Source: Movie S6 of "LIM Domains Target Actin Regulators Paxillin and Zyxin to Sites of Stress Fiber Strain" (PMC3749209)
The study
The authors film living fibroblasts on fibronectin-coated glass by spinning disk confocal microscopy. They look at stress fibre strain sites, short regions of an actin stress fibre that come under local strain spontaneously, without any applied stretch, and ask whether the LIM-domain proteins paxillin and zyxin have a role there.

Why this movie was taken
It shows the condition in which both proteins are removed or reduced. The cells are zyxin-null mouse fibroblasts treated with siRNA against paxillin, and imaged about 48 h after siRNA transfection. They express alpha-actinin-GFP (an actin crosslinker) and mApple-actin. The frames are narrow grey-scale strips: the upper strip is labelled a-actinin and the lower strip Actin, apparently the same stretch of the cell in the two channels. Frames are 10 s apart; the printed clock (min:s) runs from 00:00 to 08:20. No scale bar is visible in the frames shown and the scale is not given.

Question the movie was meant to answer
How do actin and alpha-actinin along a stress fibre behave over time in cells lacking zyxin and with reduced paxillin?

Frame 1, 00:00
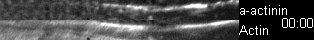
A stress fibre is a contractile cable: actin filaments are bundled by alpha-actinin, pulled by myosin II and usually anchored through focal adhesions to the fibronectin beneath. Its tension depends on every segment holding, because the segments pull on one another in series. In other cells, when a short stretch yields and elongates, zyxin moves onto it and brings in VASP and then alpha-actinin, which help rebuild the actin [PMC11118565]. Paxillin, best known from adhesions, is the second LIM protein under test. This cell has no zyxin and reduced paxillin, so the movie asks whether a weakened stretch can still regain actin and crosslinker, or whether it thins further and breaks. Myosin, adhesions and force are not labelled.

At the start, the fibre is a gently curved bundle carrying both alpha-actinin and actin, but unevenly. Two actin-rich segments flank a stretch where actin is much weaker, and alpha-actinin is also reduced there while still tracing a continuous line. That middle stretch is probably already thinned, perhaps by strain that began before filming, although a local dip out of the focal plane could look similar. One flank lies in a denser, diffuse actin background than the other, so it may be tied into a wider actin network that could share its load.

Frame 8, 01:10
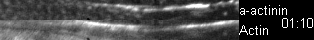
The weak stretch is still yielding: it is already roughly a third longer, with no sign of refilling. Nearly all the movement is on one side, and that flank is shortening, not just sliding. Its alpha-actinin beads move outward fastest next to the weak stretch and progressively slower farther away, so they draw about a tenth closer together. The alpha-actinin-rich block on the opposite flank scarcely moves. This fits a segment contracting, probably under myosin tension, and stretching its weakest neighbour, although the movie has no force or myosin readout.

From about 00:30 to 01:00 alpha-actinin and actin gather into a clump at the moving flank's inner end, brightest at 00:50, then mostly disperse by 01:10. Recoiling filaments may have bunched there briefly. A spot carrying both proteins also flashes at 01:00 well away from the weak stretch, so the clump may instead be a transient actin structure not specific to damage. Either way, it does not spread into the gap. Actin there remains faint, but alpha-actinin still traces thin strands across it, so a complete break is not evident.

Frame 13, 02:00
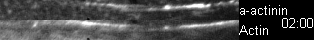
The weak stretch keeps lengthening, now nearly twice its starting length, and the moving flank retreats faster than in the first 70 s. Its inner actin end withdraws farther than its brighter outer part, and the alpha-actinin beads behave the same way: those near the weak stretch keep pace with the retreating end while those farther out lag. Filaments and crosslinker are therefore moving together as the flank shortens, and erosion of the end is not needed to explain the retreat. The opposite alpha-actinin-rich block hardly moves, suggesting firmer anchorage.

On that steadier side, alpha-actinin starts concentrating near the edge of the weak stretch at about 01:40. By 01:50 it forms a compact focus, joined by a smaller actin spot, and both persist at 02:00. Alpha-actinin nearer the gap dims meanwhile, so the focus may be bundle material recoiling and bunching as filaments slip or break. Fresh recruitment is also possible, but it is confined to this spot: the gap does not refill. Faint, laterally offset alpha-actinin strands still span it, so some filaments probably remain connected.

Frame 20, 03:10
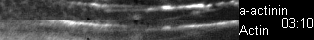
The weak stretch keeps lengthening without breaking, and what remains of the bundle there is splitting lengthwise. As the moving flank pulls away, the alpha-actinin it leaves behind resolves into two faint, roughly parallel strands, clear from about 02:50. Sub-bundles that were packed together have probably come apart as crosslinks were lost or filaments slid past one another, though separate strands may simply be easier to see once the denser flank has moved off. They probably still carry some tension.

The flank retreats at a fairly steady pace and goes on shortening. Its inner and brightest actin parts move by similar amounts, but its alpha-actinin beads farther out still lag well behind the inner ones and crowd together. Contraction within the flank therefore supplies much of the pull.

Across the gap, the alpha-actinin focus and its actin spot persist nearly in place, supporting firmer anchorage there. The block beyond them is not static, however: by 02:40 its outer tip has separated as a distinct alpha-actinin bead. Neither focus nor block spreads into the gap, where actin stays faint, so no repair is evident.

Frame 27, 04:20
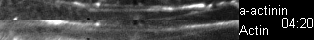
The weakened stretch may be shedding strands one at a time, but the evidence for breakage is weak. At 03:20, on the steadier side, the focus loosens and its actin spot fades, while a short oblique hook of alpha-actinin and actin appears at the block's inner end. The hook lasts to 03:40, is a compact bright spot at 03:50 and is gone by 04:00. A snapped sub-bundle recoiling and curling could look like this, though no break is seen and alpha-actinin strands still cross the gap.

By 04:00 a similar spot carrying both proteins lies at the moving flank's inner end. It rounds up and brightens by 04:20, while the flank moves on without it. Another such spot stands far off the fibre from 03:50 to 04:20. These spots may therefore be short-lived actin structures scattered through the cell, unrelated to the damage.

The flank's inner end again withdraws farther than its outer part, where actin grows brighter and more compact, as expected if the flank goes on shortening. Neither clump refills the gap, so repair remains absent.

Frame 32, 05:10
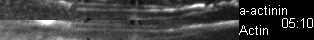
The thinned stretch is still being drawn out, and its remaining strands now look like real mechanical links. The sliding flank keeps retreating at a fairly even pace, and the inner end of the clearer alpha-actinin strand follows it almost step for step. A brighter patch near that end moves outward too, so the strand is probably being pulled along rather than merely uncovered. Its opposite side stays nearly fixed by the alpha-actinin-rich block, so the strand lengthens, probably as filaments slide past one another. By 05:10 two parallel strands are clear, with faint actin along part of the span. This supports splitting into sub-bundles that still carry some tension.

The spot carrying both proteins drifts, elongates and is gone by 04:50. Its slight sideways drift leans toward a separate punctum leaving the strip or focal plane, though a disassembling strand end remains possible. Its loss is not followed by refilling: actin in the gap stays weak, so repair is still absent.

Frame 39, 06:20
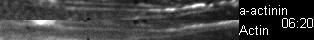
The moving flank still withdraws, but about a third more slowly than up to 05:10, and the thinned strands stay coupled to it. The clearer alpha-actinin strand's outer end follows at close to the flank's speed. A dim interval between them looks wider by 06:20, but the flank's inner edge is fading at the strip's border; its brightest alpha-actinin keeps much the same distance from the strand. Loosening of the link is therefore not established. The slower retreat may mean that contraction in the flank is running down, or that the strands resist more as they stretch.

Behind that interval the strand is still being drawn out. Its outer part moves most, material nearer the middle of the span moves progressively less, and the bright focus and block hardly move. Such graded movement fits stretching spread along the strand, probably by filament sliding, rather than a single snap. A fainter oblique strand near the steadier side meanwhile shifts sideways toward the fibre.

The focus becomes somewhat more compact, but alpha-actinin does not spread from it and actin across the span stays faint, so repair is still absent.

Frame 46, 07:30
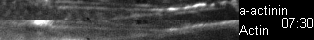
The thinned strands are still being drawn toward the moving flank, at about half the peak speed. The clearer alpha-actinin strand's outer end advances slightly farther than the flank's inner end, so the dim interval between them narrows a little. That fits strand and flank remaining coupled through filaments too sparse to see well, with the flank's own contraction now nearly spent, though the flank's end remains hard to place at the strip's edge.

Strain now falls more on the strand's middle. Its outer part moves almost as one piece, while alpha-actinin between it and the nearly stationary focus and block stays faint. The oblique strand near the steadier side closes in sideways on the fibre. Its meeting point with the strip's edge slides toward the flank as a result, so it gives no clear sign of being dragged along the fibre.

Alpha-actinin next to the focus holds its level, so there is no clear spread of thinning into the steadier side. Actin across the span remains weak, so repair is still absent, and no clean break is evident.

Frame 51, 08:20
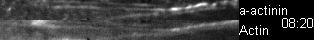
The fibre ends the movie still stretched and unrepaired, and the stretching has become more two-sided. The clearer alpha-actinin strand's brighter part creeps outward nearly as a unit, more slowly than before, so it is probably being carried along while the fainter stretch behind it lengthens. The focus and block on the steadier side now shift the opposite way at roughly half the strand's speed. The span therefore lengthens about as fast as in the previous minute, and the steadier side is firmly held rather than fixed; it may now be contracting, or its anchorage yielding. Alpha-actinin next to the focus persists.

The moving flank's actin dims at the strip's edge, through disassembly, bleaching or drift out of view. Beyond it, a punctum carrying alpha-actinin and faint actin brightens around 08:00 and fades, too far away to count as repair.

Over 8 min 20 s, neither protein refills the gap and no complete break is seen. That fits impaired repair without zyxin and with little paxillin, but one fibre cannot separate their roles.

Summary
A stress fibre carries myosin-driven tension through segments linked in series, so a weak segment must be reinforced or it will be stretched by its neighbours. In this zyxin-null, paxillin-depleted cell, the fibre starts with an actin-poor stretch between two denser flanks (00:00). One flank shortens from the start, its alpha-actinin beads crowding together as its inner end retreats, and the weak stretch nearly doubles by 02:00 and reaches roughly four times its starting length. The other flank barely shifts until the last minute, suggesting firmer anchorage. Alpha-actinin and actin form a compact focus at the steadier edge by 01:50, and a separate spot beside the moving flank is bright at 04:20, but neither spreads into the gap. From about 02:50 the remaining bundle resolves into faint parallel alpha-actinin strands. Their outer parts follow the moving flank at close to its speed, so they probably still transmit some tension while filaments slide past one another. Lengthening slows after 05:10 to about half its peak rate, and at 08:20 the stretch is thin and unrepaired, without an evident complete break.

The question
Along the weakened stretch, actin stays faint and alpha-actinin persists only as thin, separating strands; neither protein refills it during 8 min 20 s. Brief or local clumps form at its edges instead (00:50, 01:50, 03:20, 04:20). The movie answers the descriptive question clearly for this one fibre: compare 00:00, 02:00, 04:20, 06:20 and 08:20. It only partly addresses whether the two LIM proteins matter. The behaviour fits failed repair, but there is no control, zyxin-only loss or rescue here, paxillin is reduced rather than shown absent, and tension is not measured. Actin dims by a similar fraction, more than half, along both flanks, so bleaching or focus drift contributes to the fading and absolute loss in the gap is hard to judge.

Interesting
1. Alpha-actinin concentrates at the steadier edge without zyxin (01:50 onward). It could be recoiled bundle material or zyxin-independent recruitment. The focus is clear, its origin uncertain. It outlasts the brief spots carrying both proteins, which also flash off the fibre (01:00, 01:40, 04:00) and so need not mark damage. Photobleaching the focus, or photoactivating alpha-actinin in the adjacent bundle, would separate delivery from compaction.

2. The bundle separates lengthwise instead of snapping (02:50 to 08:20). Sub-bundles may lose lateral crosslinks yet keep bearing load. In other zyxin-null fibroblasts, stress fibres behave as fluid-like rather than elastic [PMC5477492], which would suit slow drawing-out. I am fairly sure of the strands, less of their tension. Laser-cutting a strand and measuring recoil would test this, and three-dimensional super-resolution imaging would exclude focus effects.

3. Lengthening is strongly one-sided until the last minute, and the steadier side's alpha-actinin block breaks up into beads, its outer tip separating by 02:40. Unequal anchorage or contractility could explain the first. The distance from the focus to the separated bead hardly changes overall, so local loss or redistribution of alpha-actinin explains the second better than stretch. The asymmetry is clear, its causes are guesses. Imaging myosin II and vinculin with traction force microscopy would help.

